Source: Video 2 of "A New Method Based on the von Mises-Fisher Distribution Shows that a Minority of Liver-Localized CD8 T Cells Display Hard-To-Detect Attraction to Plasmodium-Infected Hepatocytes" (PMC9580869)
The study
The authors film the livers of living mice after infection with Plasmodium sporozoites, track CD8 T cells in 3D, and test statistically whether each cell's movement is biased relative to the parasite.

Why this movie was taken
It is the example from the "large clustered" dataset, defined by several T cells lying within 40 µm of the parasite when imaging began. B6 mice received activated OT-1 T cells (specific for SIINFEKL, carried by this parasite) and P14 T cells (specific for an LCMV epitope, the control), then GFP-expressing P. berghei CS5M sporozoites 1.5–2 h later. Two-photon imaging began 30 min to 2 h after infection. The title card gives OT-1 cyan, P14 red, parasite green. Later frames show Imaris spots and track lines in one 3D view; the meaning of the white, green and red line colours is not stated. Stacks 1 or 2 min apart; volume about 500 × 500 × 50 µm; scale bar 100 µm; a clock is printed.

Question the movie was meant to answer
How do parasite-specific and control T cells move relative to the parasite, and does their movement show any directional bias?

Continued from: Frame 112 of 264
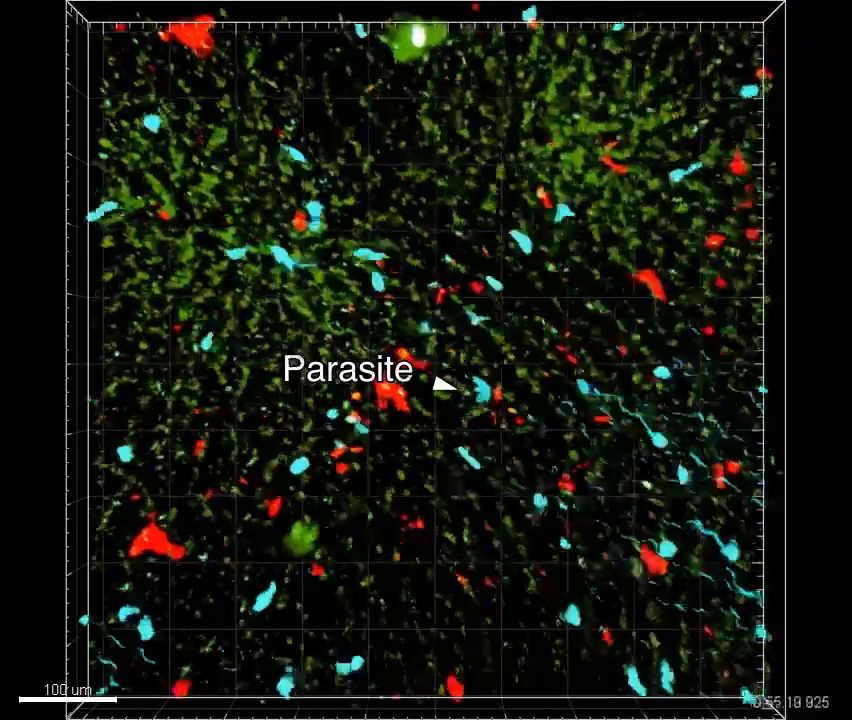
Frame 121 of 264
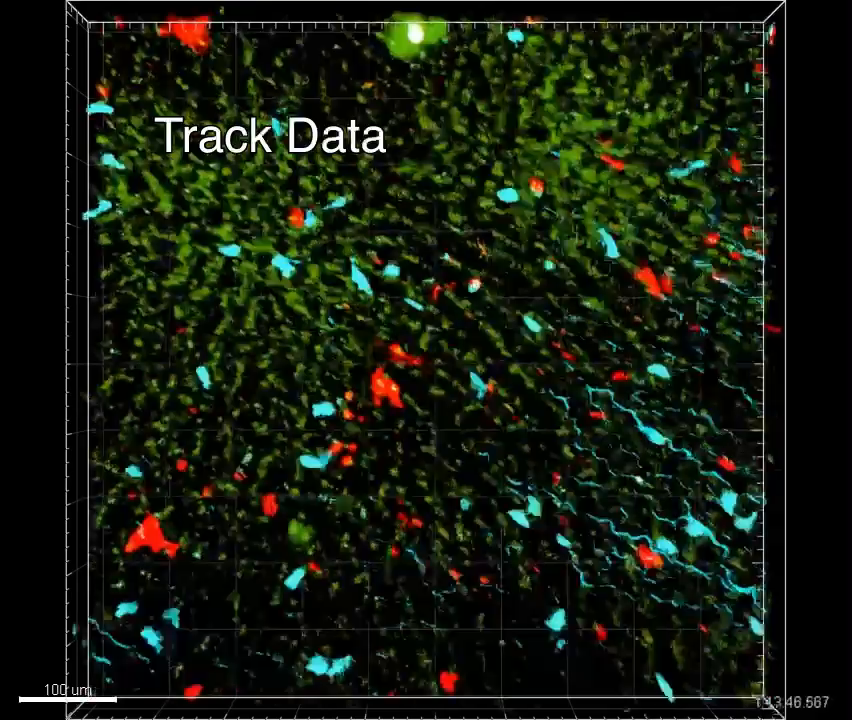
The OT-1 cell at the parasite keeps its post to the end of this replay (about 74 minutes), so it has been retained for nearly an hour. It narrows and broadens without travelling, and the thin P14-labelled object stays beside it. No OT-1 or P14 cell visibly joins them, so any attractant released here did not visibly enlarge the cluster.

Two free OT-1 cells crawl in opposing senses at about 3 µm per minute. One starts roughly 110 µm from the parasite and travels almost 60 µm but ends only about 20 µm nearer, while another, 155 µm out, moves nearly 50 µm almost straight away. Such oblique and outward paths fit patrol along sinusoids better than strong attraction.

About 250 µm out, an OT-1 cell extends a process yet stays against a P14-labelled body throughout, another long contact without a marked parasite. Tracks announced next can test weaker bias, including in depth.

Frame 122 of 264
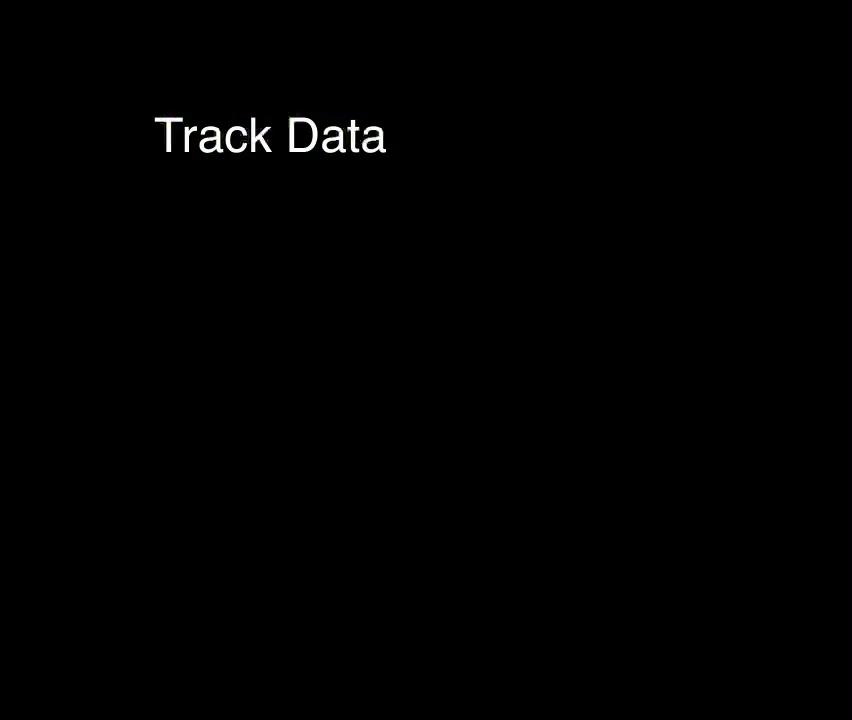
No liver time passes here: the T cells and parasite vanish because the movie cuts to a title card, so the last state seen, with one OT-1 cell still stationed at the parasite, stands unchanged.

The tracks to come should separate two behaviours that both build clusters. If T cells sense an attractant, their steps should turn toward the parasite more often than random steps would, perhaps in P14 cells too. If SIINFEKL recognition only retains cells, OT-1 paths should be undirected until they shorten into knots at the parasite. Sinusoids complicate this, because a vessel leading to the parasite can straighten a path without any chemical cue.

It will also matter whether the large, fixed P14-labelled bodies are tracked as cells, since they would make the control population look falsely immobile.

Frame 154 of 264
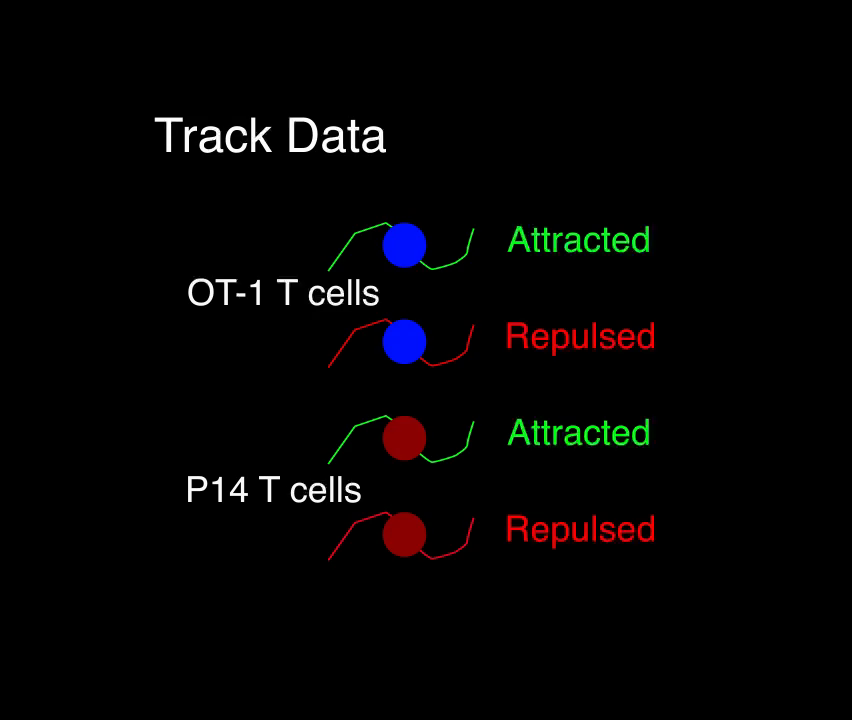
No liver time passes, but the key now says how each T cell's path will be judged: OT-1 and P14 cells alike can carry a track classed as attracted or repulsed. The identical drawn paths are symbols, so they do not show that all four combinations occur. Tracks with neither label are probably cells without detectable bias.

These classes describe direction, not mechanism. An "attracted" cell may follow a chemical cue or a sinusoid that happens to lead to the parasite, and a "repulsed" one may simply be patrolling outward, with no repellent involved. With many cells tested, a few labels of either kind could arise by chance.

Attracted P14 cells would point away from SIINFEKL recognition and toward a shared cue or vessel layout. One label per track could also hide a reversal, as in the second OT-1 cell that neared the parasite and then left, while shape changes in the stationed cell could pass for movement.

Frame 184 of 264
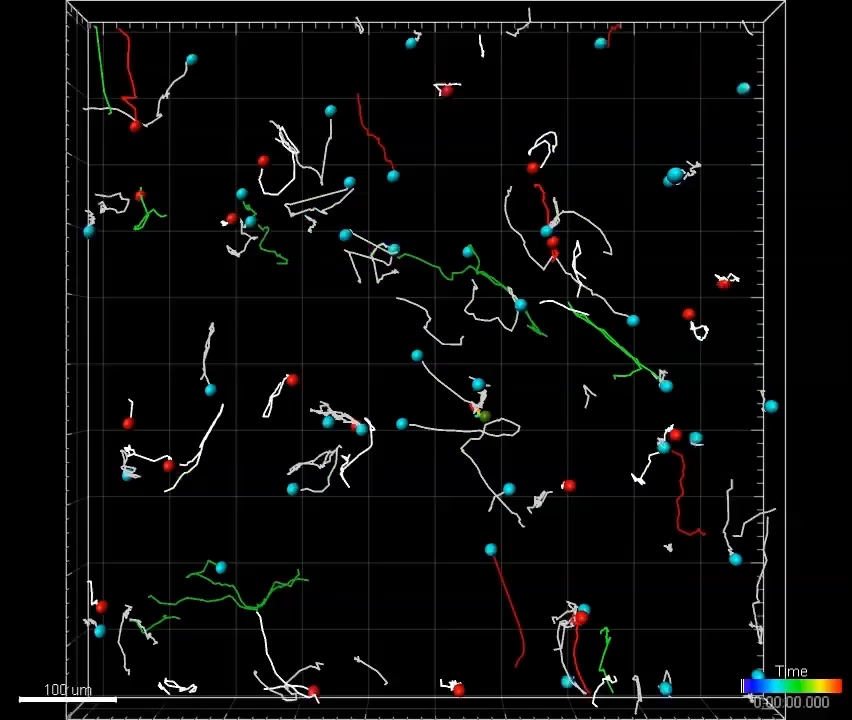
The paths of all tracked T cells now appear together, with spots at their starting positions, and most carry no bias label. Both attracted and repulsed tracks occur, but the attracted ones all lie about 100 µm or more from the parasite, and each class includes at least one P14 cell. SIINFEKL recognition alone would not predict this.

The two OT-1 cells I followed are confirmed: one runs straight in and knots at the parasite, while the other loops past and leaves. Neither is classed as attracted, probably because arrest or reversal dilutes a short approach. Several attracted tracks overlap along one line, and others meet at a fork, which suggests shared sinusoids could create apparent bias without a chemical cue.

At the start the authors place one OT-1 cell within 40 µm of the parasite, about 35 µm away where the dim hook lay. The nearest P14 spot is more than 100 µm away; the small mark beside the parasite is the late end of its own time-coded drift track, not a P14 cell. The early cluster is therefore not mixed in the tracked data, and neither the thin P14-labelled object nor the large body between the incoming OT-1 cells was tracked as a T cell.

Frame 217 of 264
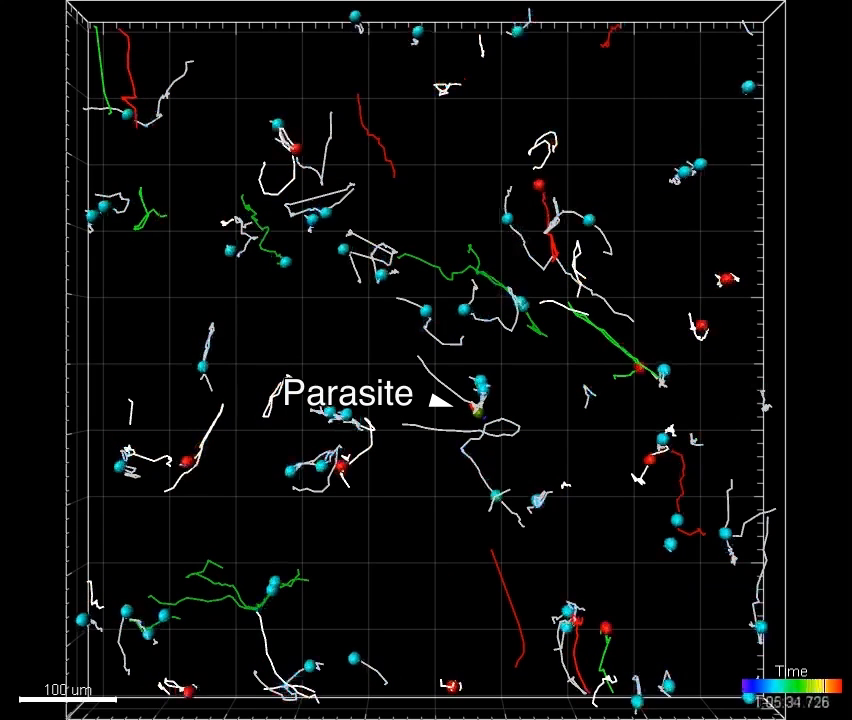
Three OT-1 cells converge on the parasite within 12 minutes, forming a cluster that no tracked P14 cell joins. The resident moves in from about 35 µm to roughly 10 µm, the incoming cell arrives to about 25 µm and a visitor to about 15 µm; the visitor loops out and back, then leaves after about 43 minutes. The two that remain sit together roughly 20–30 µm off, so my single "stationed" OT-1 cell was probably a pair. P14 spots stay over 100 µm away throughout, so retention here is confined to cells that can recognise SIINFEKL, although P14 cells had few chances to be tested this close.

Farther out, traffic looks channelled. On one attracted path, a P14 spot crawls inward until about 33 minutes, then one retraces the same line outward, either a reversal or a second cell. Along another attracted path, two OT-1 cells come from separate branches, meet at a fork and travel on in tandem, still about 280 µm away. A P14 cell lingers, then leaves along a repulsed track after about 43 minutes. Shared sinusoids probably explain much of this, though a weak attractant is not excluded.

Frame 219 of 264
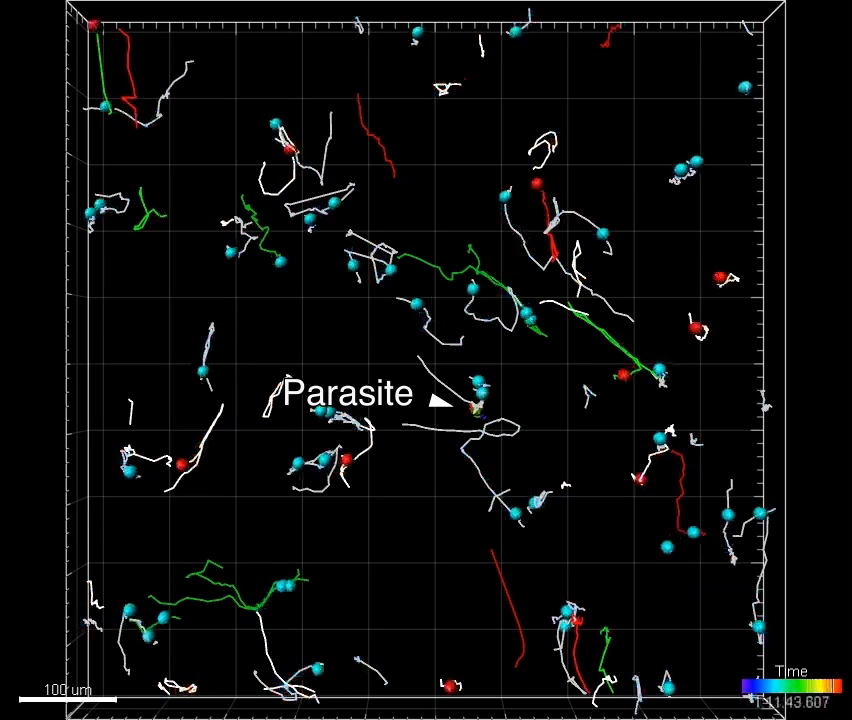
The OT-1 pair beside the parasite holds for another 6 minutes, to about 72 minutes, without visible recruitment. Its two spots separate slightly, to about 12 µm apart, roughly 20 and 30 µm from the parasite. This modestly supports a pair, though one elongated cell split in two is still possible. No tracked P14 cell is near, so antigen-dependent holding remains a sufficient explanation for this small group.

Meanwhile the visiting OT-1 cell leaves at nearly 5 µm per minute, nearing a nearly stationary OT-1 cell over 100 µm out. A P14 cell on an attracted path turns into a side branch, ending almost 20 µm nearer the parasite but still about 160 µm away. Two OT-1 cells on another attracted path move about 10 µm inward together, while one on a repulsed path heads outward at about 4 µm per minute. Such opposed traffic fits branching sinusoids, with a weak attractant still possible.

Spots lost or gained mainly near the edges probably mean cells crossing the imaged volume or track gaps, not death.

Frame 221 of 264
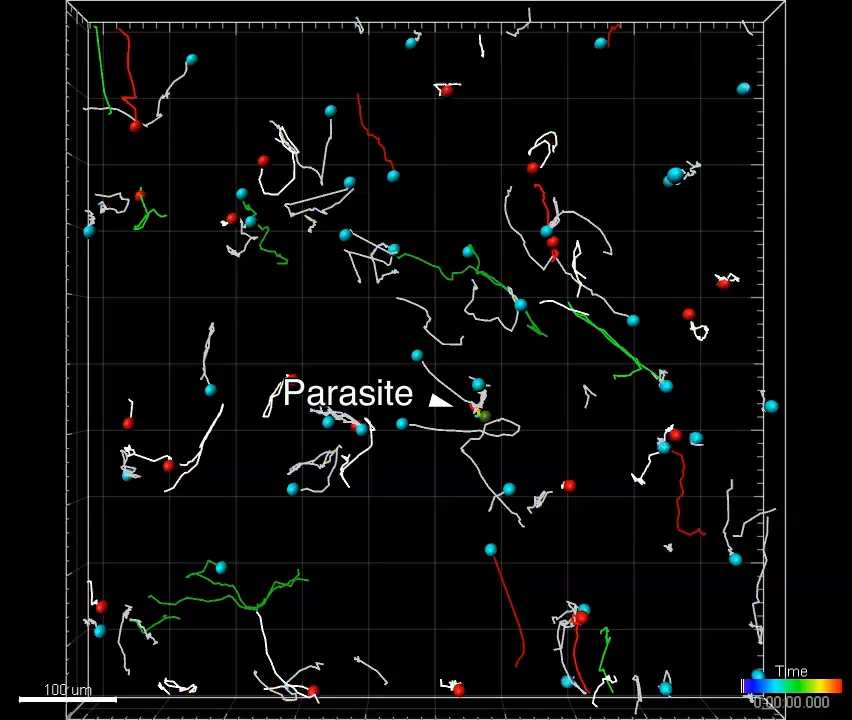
The liver has not moved forward here: the clock returns from about 72 minutes to 0:00, so the T cells have not jumped, and start and end can be compared directly.

At the parasite, one OT-1 cell starts about 35 µm away, close to where a spot sits at the end, while the incoming OT-1 cell starts about 95 µm out. Two separate origins make the final OT-1 pair more likely than one elongated cell split in two. No P14 spot lies within 100 µm of the parasite at either time, so the control cells were neither in the cluster at the start nor gathered into it later. The parasite itself shifts only about 10 µm, probably tissue drift.

On one attracted path, two OT-1 cells that probably started about 75 µm apart end side by side, still over 100 µm from the parasite, while a third leaves that route. A shared sinusoid fits this, with weak attraction possible. One repulsed OT-1 track opens with an unusually long straight segment, perhaps a flow-carried cell or a tracking link.

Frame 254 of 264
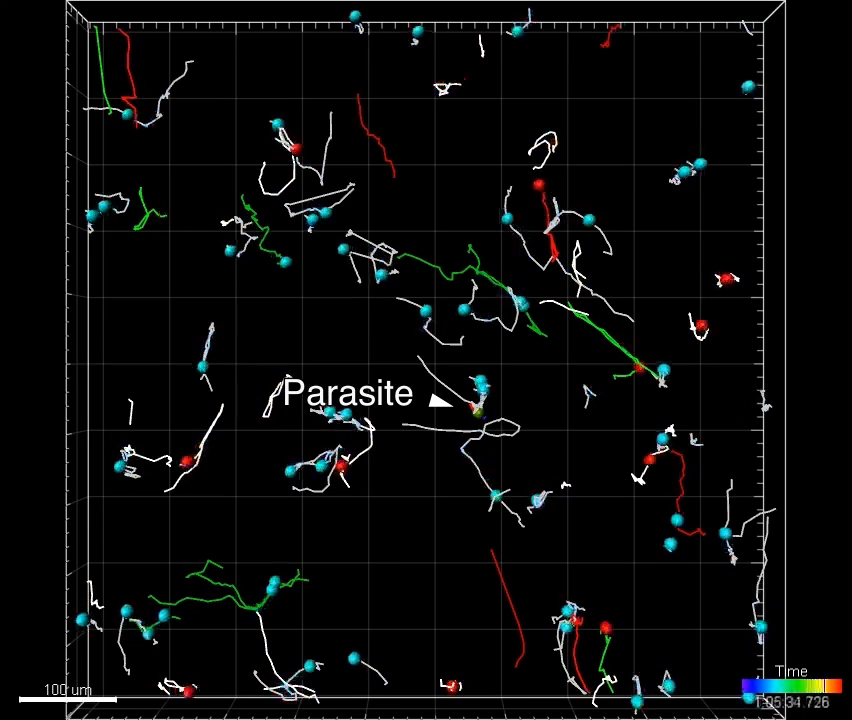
The replay shows the cluster peaking early and then thinning. The resident OT-1 cell moves in from about 35 µm, the visitor passes within about 15 µm at 12 minutes, and the incoming cell arrives at the same time, so three OT-1 cells briefly lie within about 25 µm of the parasite. By 43 minutes the resident and incoming cells have shifted to about 20–35 µm, where they stay as a pair. My earlier description of a cell anchored at the parasite was therefore too strict. SIINFEKL recognition, adhesion between the two cells or confinement in one sinusoid could each hold them.

The visitor swings out to about 45 µm, returns to 20–25 µm at 30–43 minutes, then leaves, reaching over 80 µm. Reaching the parasite was thus not enough to hold every OT-1 cell.

On one attracted path, a lingering OT-1 cell moves inward only after another reaches it near 43 minutes; the two then travel together. On another, two P14 spots follow each other inward by 20 minutes, before one heads outward along the same line. Antigen cannot explain P14 use of that route; a shared vessel probably can, though a weak cue remains possible.

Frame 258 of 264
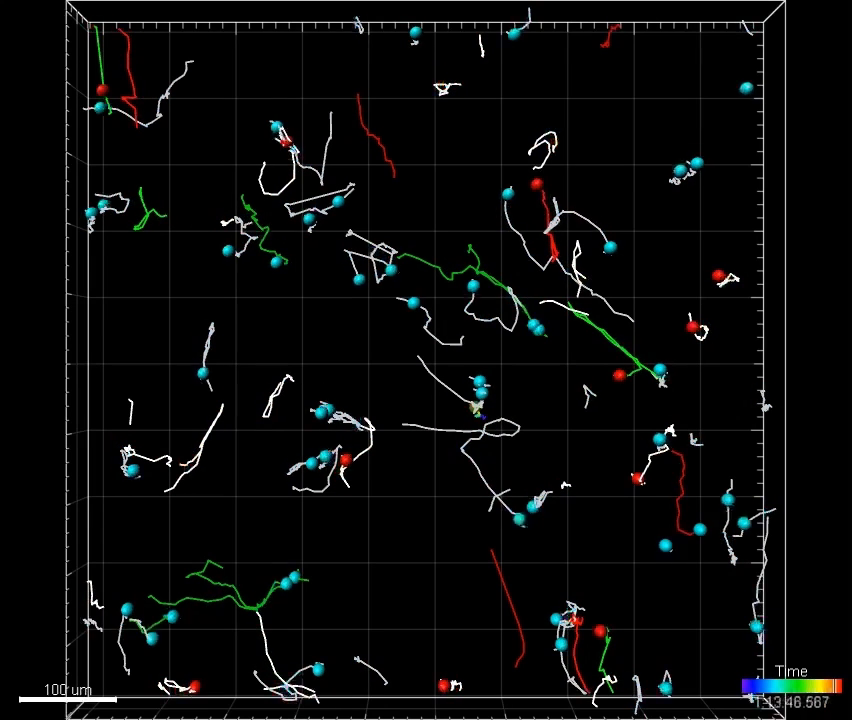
The OT-1 pair stays near the parasite to the end, about 74 minutes, reopening from overlapping to about 12 µm apart (roughly 20 and 30 µm from it) with no newcomer. No tracked P14 cell is within 100 µm at any point in this interval, so the final cluster is OT-1 only. The visiting OT-1 cell keeps leaving at nearly 5 µm per minute, ending about 115 µm out near another OT-1 cell.

Two OT-1 cells travel about 30 µm together on an attracted path but end only about 15 µm nearer the parasite, as a sinusoid running obliquely could produce. A P14 cell also gains about 20 µm, while an OT-1 cell on a repulsed path moves outward at about 3 µm per minute.

At a far corner, a P14 cell that has just appeared at the edge of the volume shifts nearly 60 µm along an attracted track in two minutes, too fast for ordinary crawling; flow or mistaken linking probably explains it. Such a track can count as directed without any sensing. Local retention remains better supported than long-range attraction, though weak bias is possible.

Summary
Activated CD8 T cells patrol the liver, probably mostly along sinusoids, and some OT-1 cells settle near the infected hepatocyte. At 0:00, both populations were dispersed through the tissue, and one tracked OT-1 cell, seen as a dim hook, lay about 35 µm from the parasite. Within about 12 minutes it moved closer while two more OT-1 cells came in from about 85–95 µm at up to 7–8 µm per minute, so three briefly lay within about 25 µm. Two then stayed within about 35 µm until about 74 minutes, changing shape and shifting a little. The third looped out and back, left after about 43 minutes and ended about 115 µm away. No tracked P14 cell came within 100 µm. Elsewhere, cells often crawled at roughly 3–5 µm per minute in mixed directions, often along shared paths, while others stalled with no marked parasite. I saw no later recruitment. SIINFEKL recognition could explain OT-1 retention, but signalling and killing were not visible.

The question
The movie answers this partly. Both populations patrol, but only OT-1 cells gather at the parasite: three converge early and two stay (frames 86–99, 221–258). The authors' classes, introduced in frame 154, include attracted and repulsed tracks among OT-1 and P14 cells, while most tracks carry neither label (frame 184). Attracted tracks lie about 100 µm or more away, and the cells that settle are not labelled attracted. By eye, an early local convergence followed by retention outweighs any general convergence. In *P. yoelii* infection, modelling of cluster sizes favoured recruitment that grows with the cluster over retention, and control T cells were also drawn in (PMC6764016), so weak attraction stays possible. The view flattens depth, vessels are unlabelled, some tracks may be misjoined, and one parasite cannot provide the statistics or separate a chemical cue from sinusoid layout. Distances use the printed scale bar; it makes the field about 700 µm wide rather than the stated 500, so they could be about 30% too large.

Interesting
1. Two OT-1 cells meet and travel about 65–70 µm together along an attracted path, mostly after 43 minutes (frames 243–258), and another pair comes from separate branches and leaves a fork in tandem. They could share a vessel, or one could influence the other. The joint travel is fairly certain, its cause is not. Labelling sinusoids and comparing paired paths with simulations confined to that network would test this.

2. Two OT-1 cells reach the parasite almost together by separate paths, yet one stays and the other leaves after half an hour (frames 89–99, 225–254). Only the first may have found presented peptide, or the second may simply have been in a passing sinusoid. I am fairly sure of the paths, not of the reason. A calcium reporter in the OT-1 cells, and parasites lacking SIINFEKL, would help.

3. Large P14-labelled bodies, and a thin P14-labelled object beside the parasite, keep nearly the same sites while OT-1 cells move (frames 69, 99). They could be Kupffer cells that took up labelled material, P14 clumps or autofluorescence. I am fairly sure the large ones are not single patrolling T cells, less sure of the thin one, though neither it nor the large central body carries a track. F4/80 staining and a liver given no P14 cells would distinguish these.

